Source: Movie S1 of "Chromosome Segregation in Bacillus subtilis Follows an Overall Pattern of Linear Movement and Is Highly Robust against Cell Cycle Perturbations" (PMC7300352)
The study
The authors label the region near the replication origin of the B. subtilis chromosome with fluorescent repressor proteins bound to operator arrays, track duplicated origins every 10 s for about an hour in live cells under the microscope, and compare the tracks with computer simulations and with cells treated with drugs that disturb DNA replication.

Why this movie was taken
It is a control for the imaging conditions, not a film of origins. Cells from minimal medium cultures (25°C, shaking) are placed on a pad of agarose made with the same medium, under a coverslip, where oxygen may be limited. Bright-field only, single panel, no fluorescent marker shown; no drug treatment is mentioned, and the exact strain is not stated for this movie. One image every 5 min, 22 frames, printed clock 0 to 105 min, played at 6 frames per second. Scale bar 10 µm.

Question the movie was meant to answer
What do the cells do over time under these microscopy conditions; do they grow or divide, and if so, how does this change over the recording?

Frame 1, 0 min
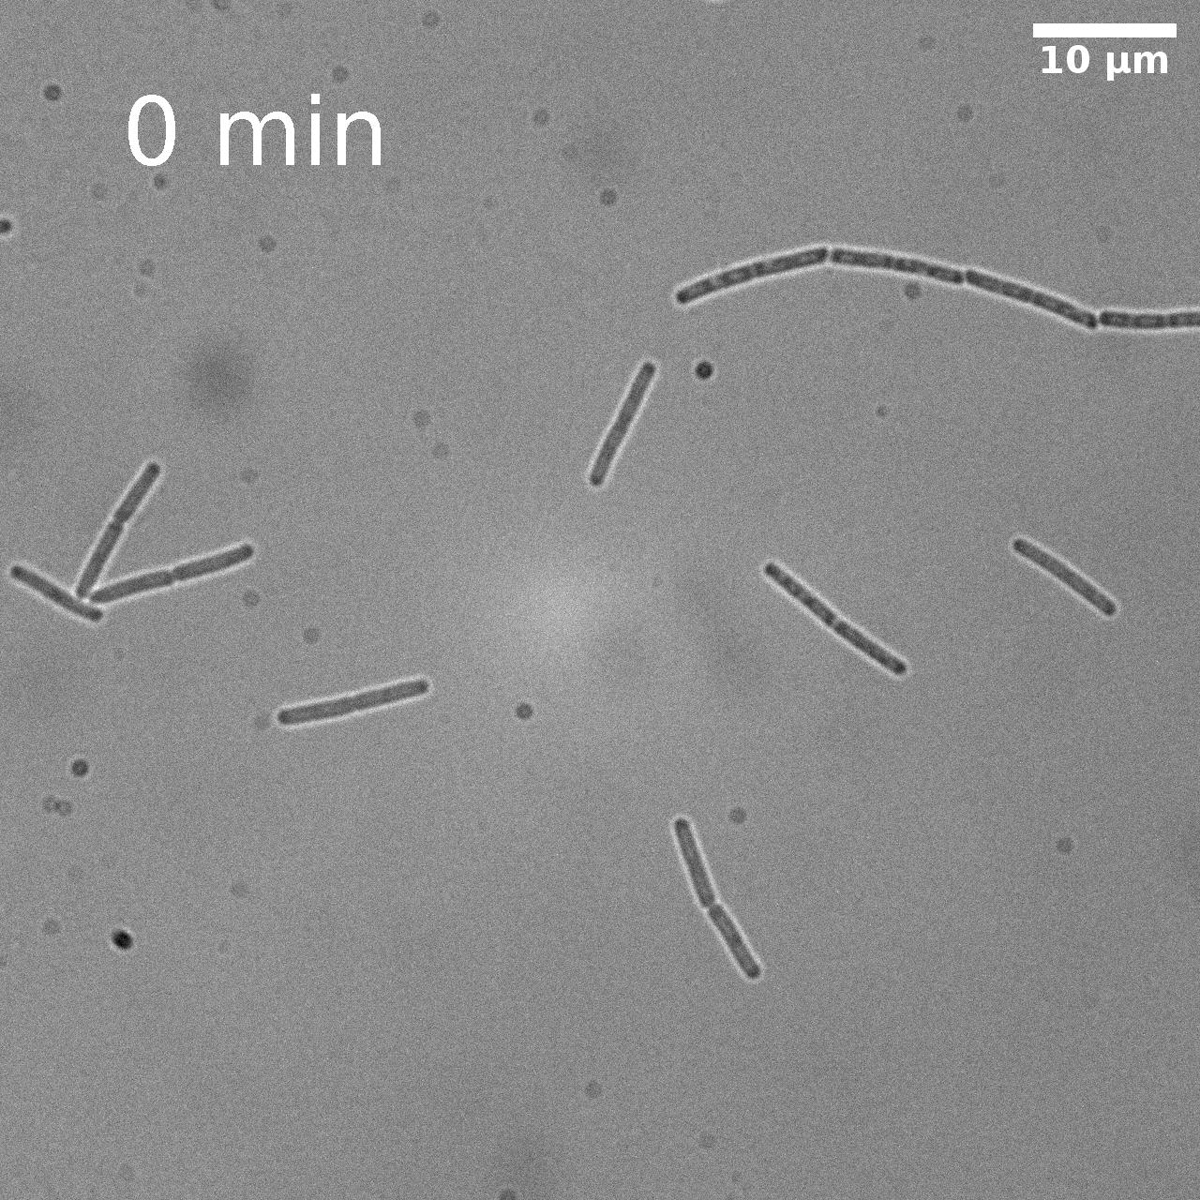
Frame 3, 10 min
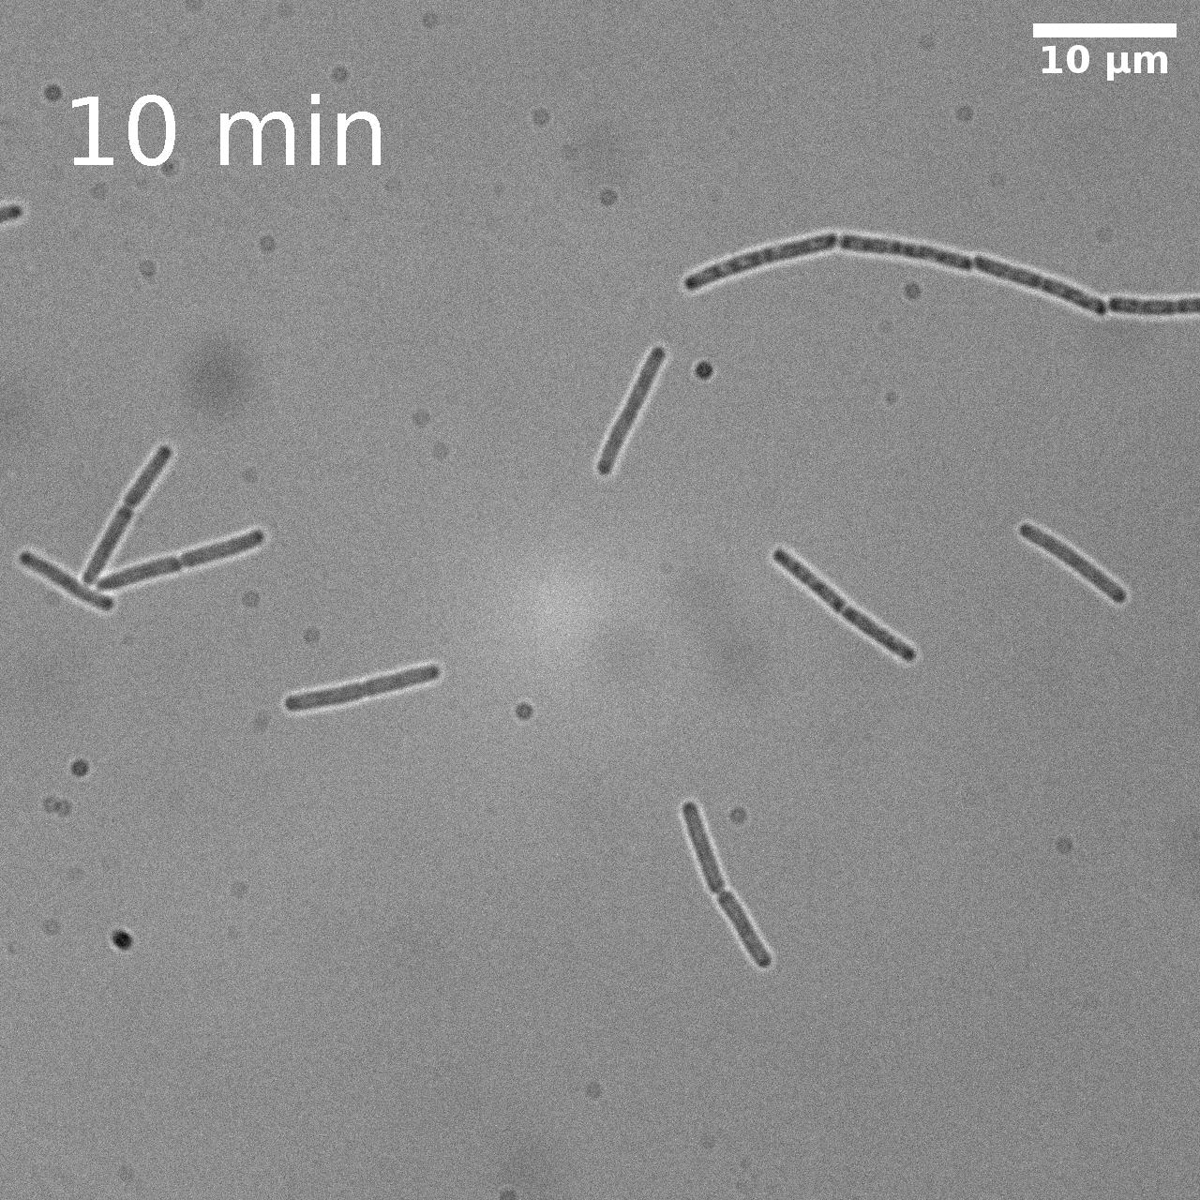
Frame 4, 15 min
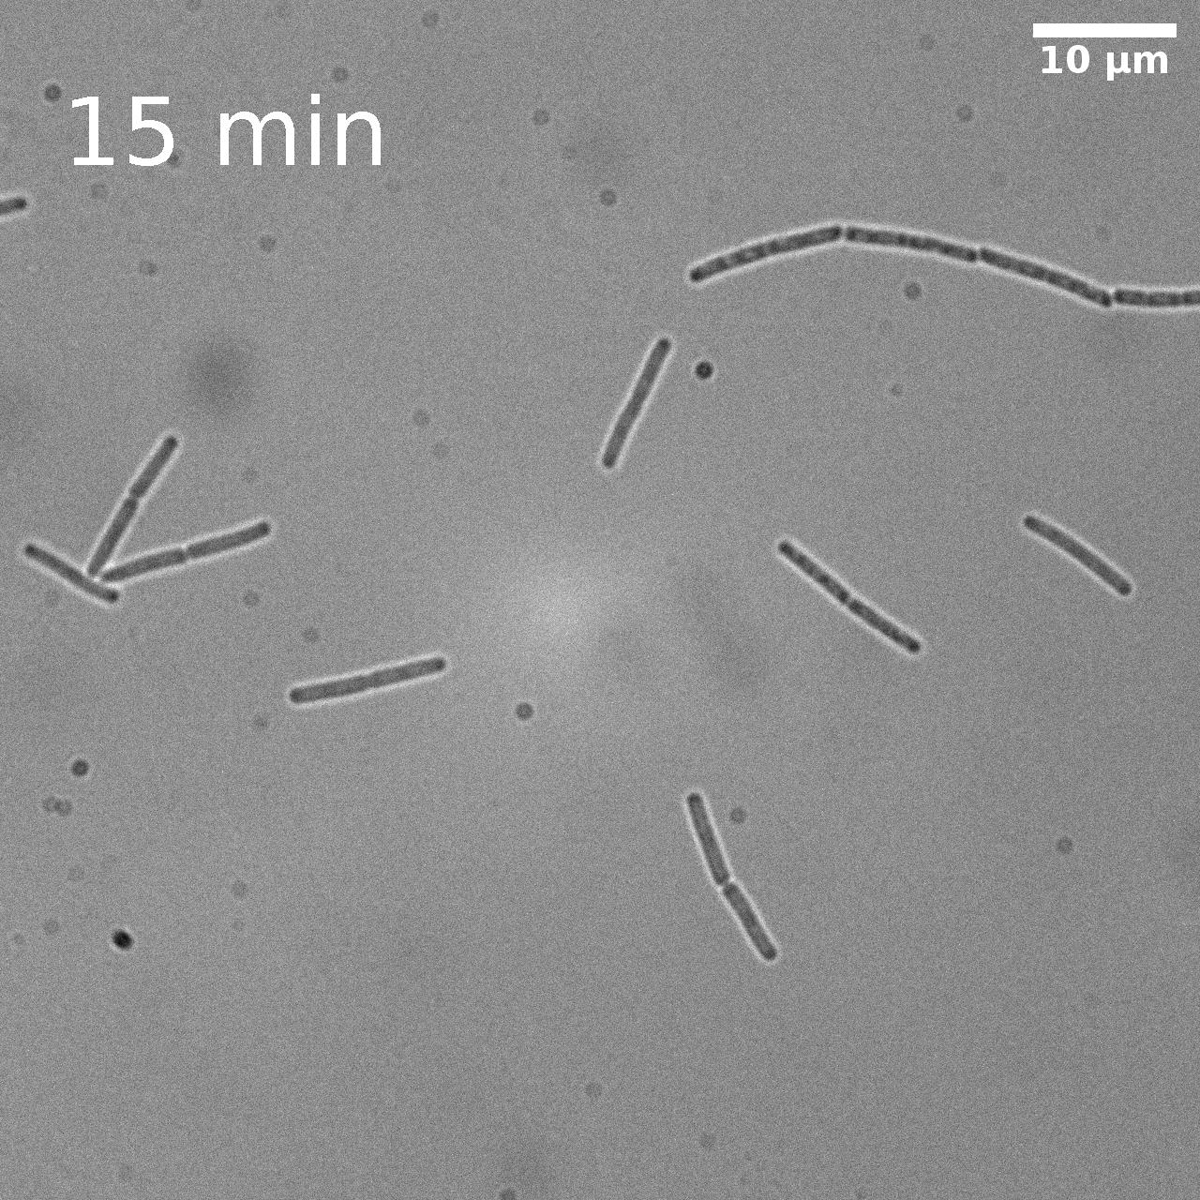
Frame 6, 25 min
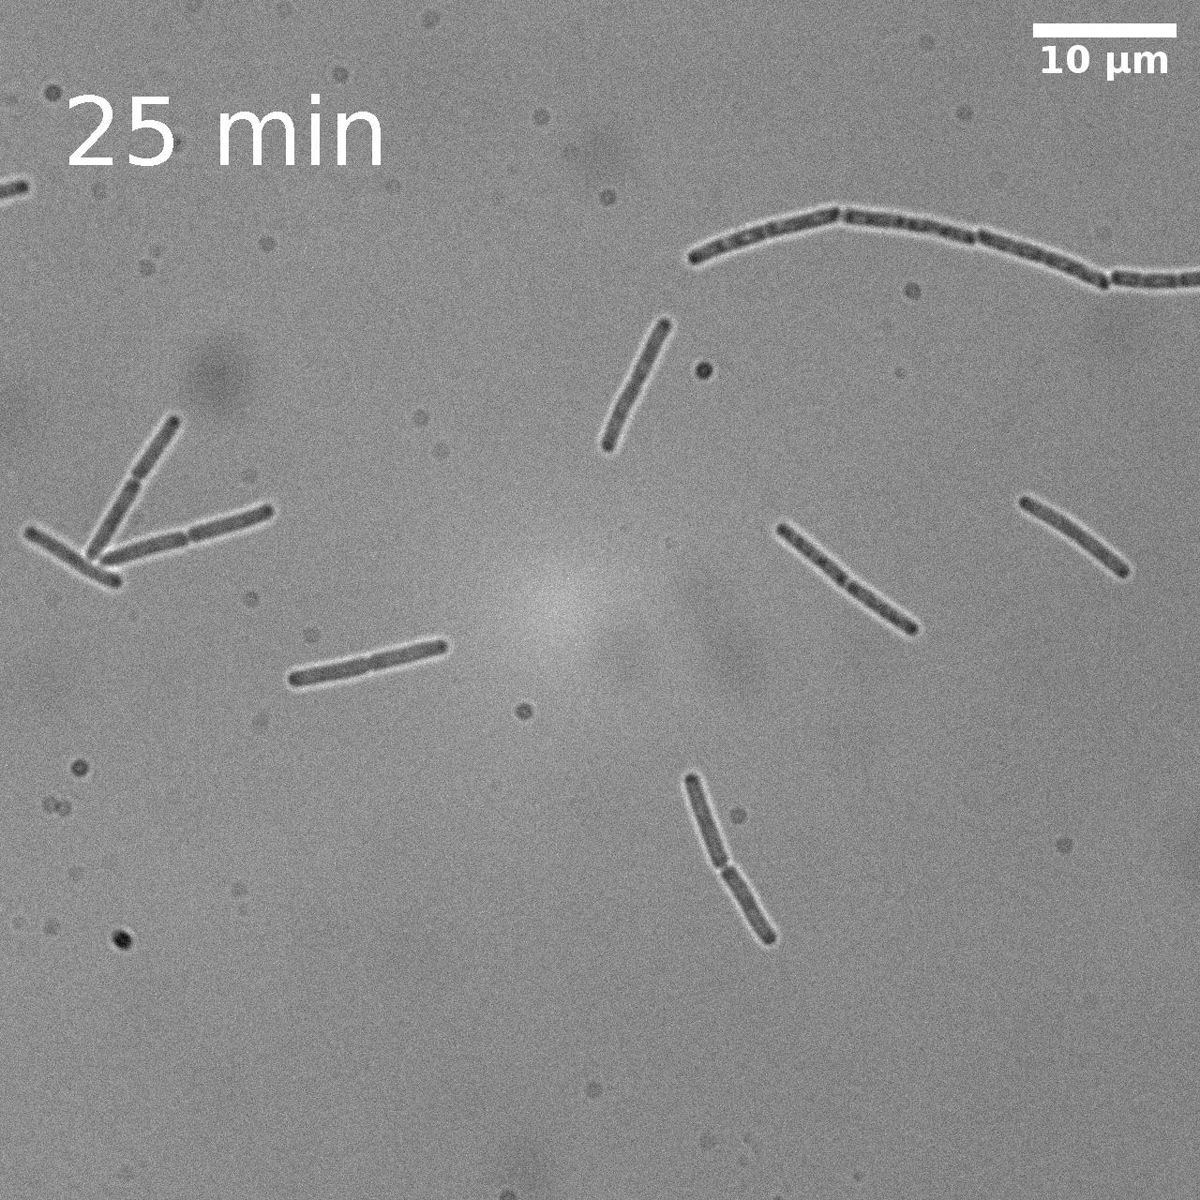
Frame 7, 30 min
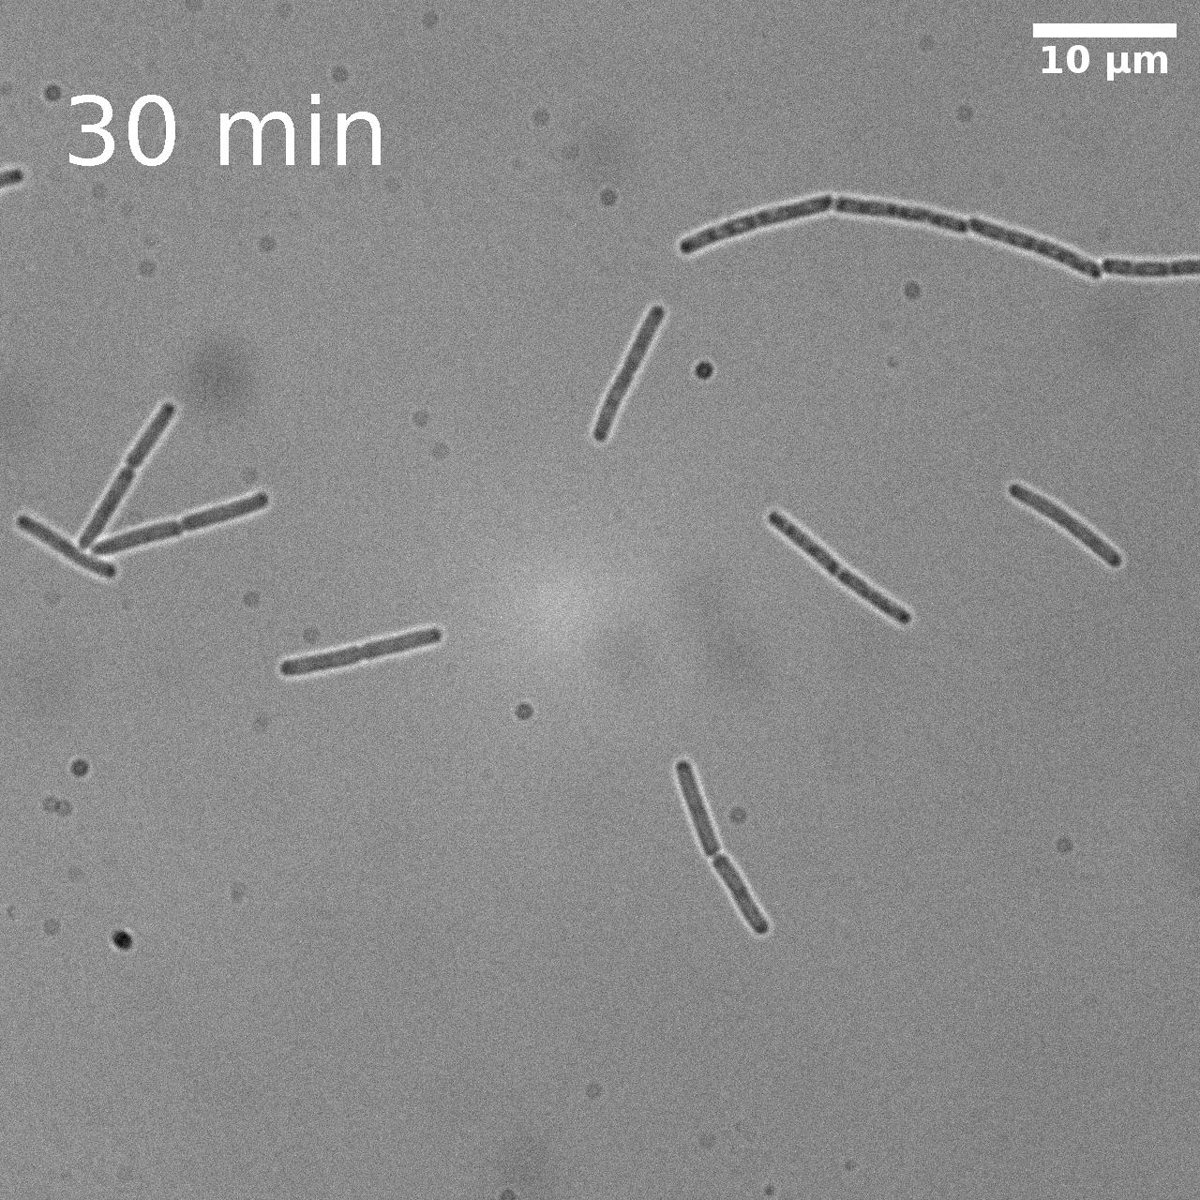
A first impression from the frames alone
Growth is all-or-none, and attached cells always share the same state. Seen: every evenly textured unit ends at about 1.6 to 1.9 times its starting length, while the three complete chain units and the central pair stay within measurement error of their starting length for 105 min. No intermediate growers are seen. The state is concordant within every attached group: all measurable chain units are arrested, both central sisters are arrested, and both sisters of each growing pair grow. Arrested and growing cells lie only micrometres apart. Inference: independent handling damage or a local oxygen deficit should sometimes split attached sisters. Concordance points instead to a state set before or during the last divisions and inherited along the lineage, or to damage to whole chains during mounting. The central pair may be a fragment of the same arrested lineage. Competence or another slow-growth state is possible but untested. The number of groups is small. If arrested cells enter the origin-tracking data, they could add a second population with little segregation.

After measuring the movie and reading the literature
Attached bacteria either all grow or all stall
In one 105-minute film of Bacillus subtilis, five of fifteen measured cells barely lengthened (under 2%) while ten lengthened by about half to nearly double, and in all five groups that were already attached at the start, the attached cells shared the same fate.

Three tests that the interpretation needs could not be run: there is no viability dye or reporter, no record before the first frame and no second film. What follows is one field of cells.

Bacillus subtilis often stays attached after division, so attachment is a rough record of kinship. The first reader saw that attached cells either all grew or all stood still. Of 15 measured cells, five hardly changed in 105 min: three complete chain units (ratios 1.01, 1.00, 0.97) and two central sisters (1.01 each). A fourth, partly visible chain unit kept its internal septum 68 px from the joint and seems arrested too. The other ten grew 1.43- to 1.93-fold, measured automatically or, in the left cluster, semi-manually. None lay in between.

Five groups were clearly attached at the start, and five of five were concordant: two arrested, three growing. I first counted six, but the neighbouring 'pair' gains a clear septum only during the film. Random assignment would give such concordance with P = 0.017, and even this treats cells as independent. Only two arrested groups exist, and they may be pieces of one chain.

Some measurements cut the other way. The central pair did lengthen by 1.5%, more than fit error, so 'none' means under 2%. Growers are not alike: the lower sisters differed, and doubling times shortened from about 230-305 to 92-107 min. Arrested cells are more banded at the first frame, but the classes nearly meet later, and width does not separate them.

A growing rod lay 5.2 and finally 2.2 µm from the chain, which argues against local oxygen shortage without measuring oxygen. The best reading is that the arrested cells were already arrested when filming began and share that state as siblings handled together. Injury, death, dormancy or a very long lag cannot be told apart. Damage to whole chains predicts the same concordance as inheritance, so the first reader's inference is reasonable but unproven.

The paper reports lag and then growth in a majority of cells. Its Fig S1 plots six growing cells and no flat one. The authors attribute a shortfall in segregation events to lag; a non-growing fraction might contribute, but this film has no origin marker.

The nearest paper opened shows related E. coli cells arresting in clusters. B. subtilis also has growth-rate heterogeneity and non-growing states. What remains new is a small instance: five concordant groups in one unstressed B. subtilis field.

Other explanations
The first two are versions of the best explanation (0.75 in all).
1. Whole-group injury or death, about 0.45. For: no recovery, banded cytoplasm. Against: no lysis or shape loss in 105 min, although dead cells can stay intact; no dye.
2. Lineage-inherited dormancy (competence escape, low GTP, AbrB noise), about 0.30. For: sibling concordance; competent cells can stay unelongated for over 90 min; low-GTP cells are non-growing and viable. Against: no reporter; culture exponential, not stationary.
3. Very long lag or very slow growth on the pad, about 0.15. For: growers accelerate after a slow phase; the central pair has a small positive slope. Against: no unit between 1.02 and 1.43; no late starter.
4. Local oxygen or nutrient deficit, about 0.07. Against: growing rod 2.2-5.2 µm from the chain. No oxygen measurement.
5. Measurement artefact, about 0.03. Against: the same method finds 1.4-1.8-fold growth; internal landmarks in arrested cells keep their spacing.
Separate issue: the central pair may be a broken piece of the chain, which would make the arrested sample one lineage. Untestable here.

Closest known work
Nearest: PMC6122811 (opened, passages): in E. coli, clusters of related cells enter growth arrest together. Same: growth arrest shared by kin. Differs: lactose toxicity, microfluidics, full lineages. Left as new: only the instance, unstressed B. subtilis with 5 of 5 attached groups concordant, kinship inferred from attachment.
PMC4366234 (opened, passages): sRNA/AbrB growth-rate heterogeneity in exponential B. subtilis; graded, no attached-group result in the passages read.
PMC12221987 (opened, passages): non-growing, viable low-GTP B. subtilis persisters; reporter and antibiotic.
PMC4474612 (opened, passages): competent B. subtilis do not elongate for over 90 min after dilution; stationary-phase origin.
PMC13729185 (opened, passages): non-growing small cells in ytr mutants.
PMC7547420 (opened, passages): same laboratory suggests subpopulations with diverging growth rates.
PMC6813450 (opened by keyword): nothing relevant returned.

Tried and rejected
Whole-chain length as growth: rejected (edge truncation plus drift; unit 4 septum fixed). True shrinkage of chain unit 3 (3%; texture stretch about 0.96 with falling correlation): not accepted, as overlap at the joint could explain it, but not excluded. Thinner arrested cells: hinted at by one width measure, not by a second. Counting the neighbouring pair as attached sisters: withdrawn. P = 0.004: replaced by 0.017. Early septum tracks in the lone rods: scores too weak to use. Literature searches: no direct match for chain-wide arrest in B. subtilis.

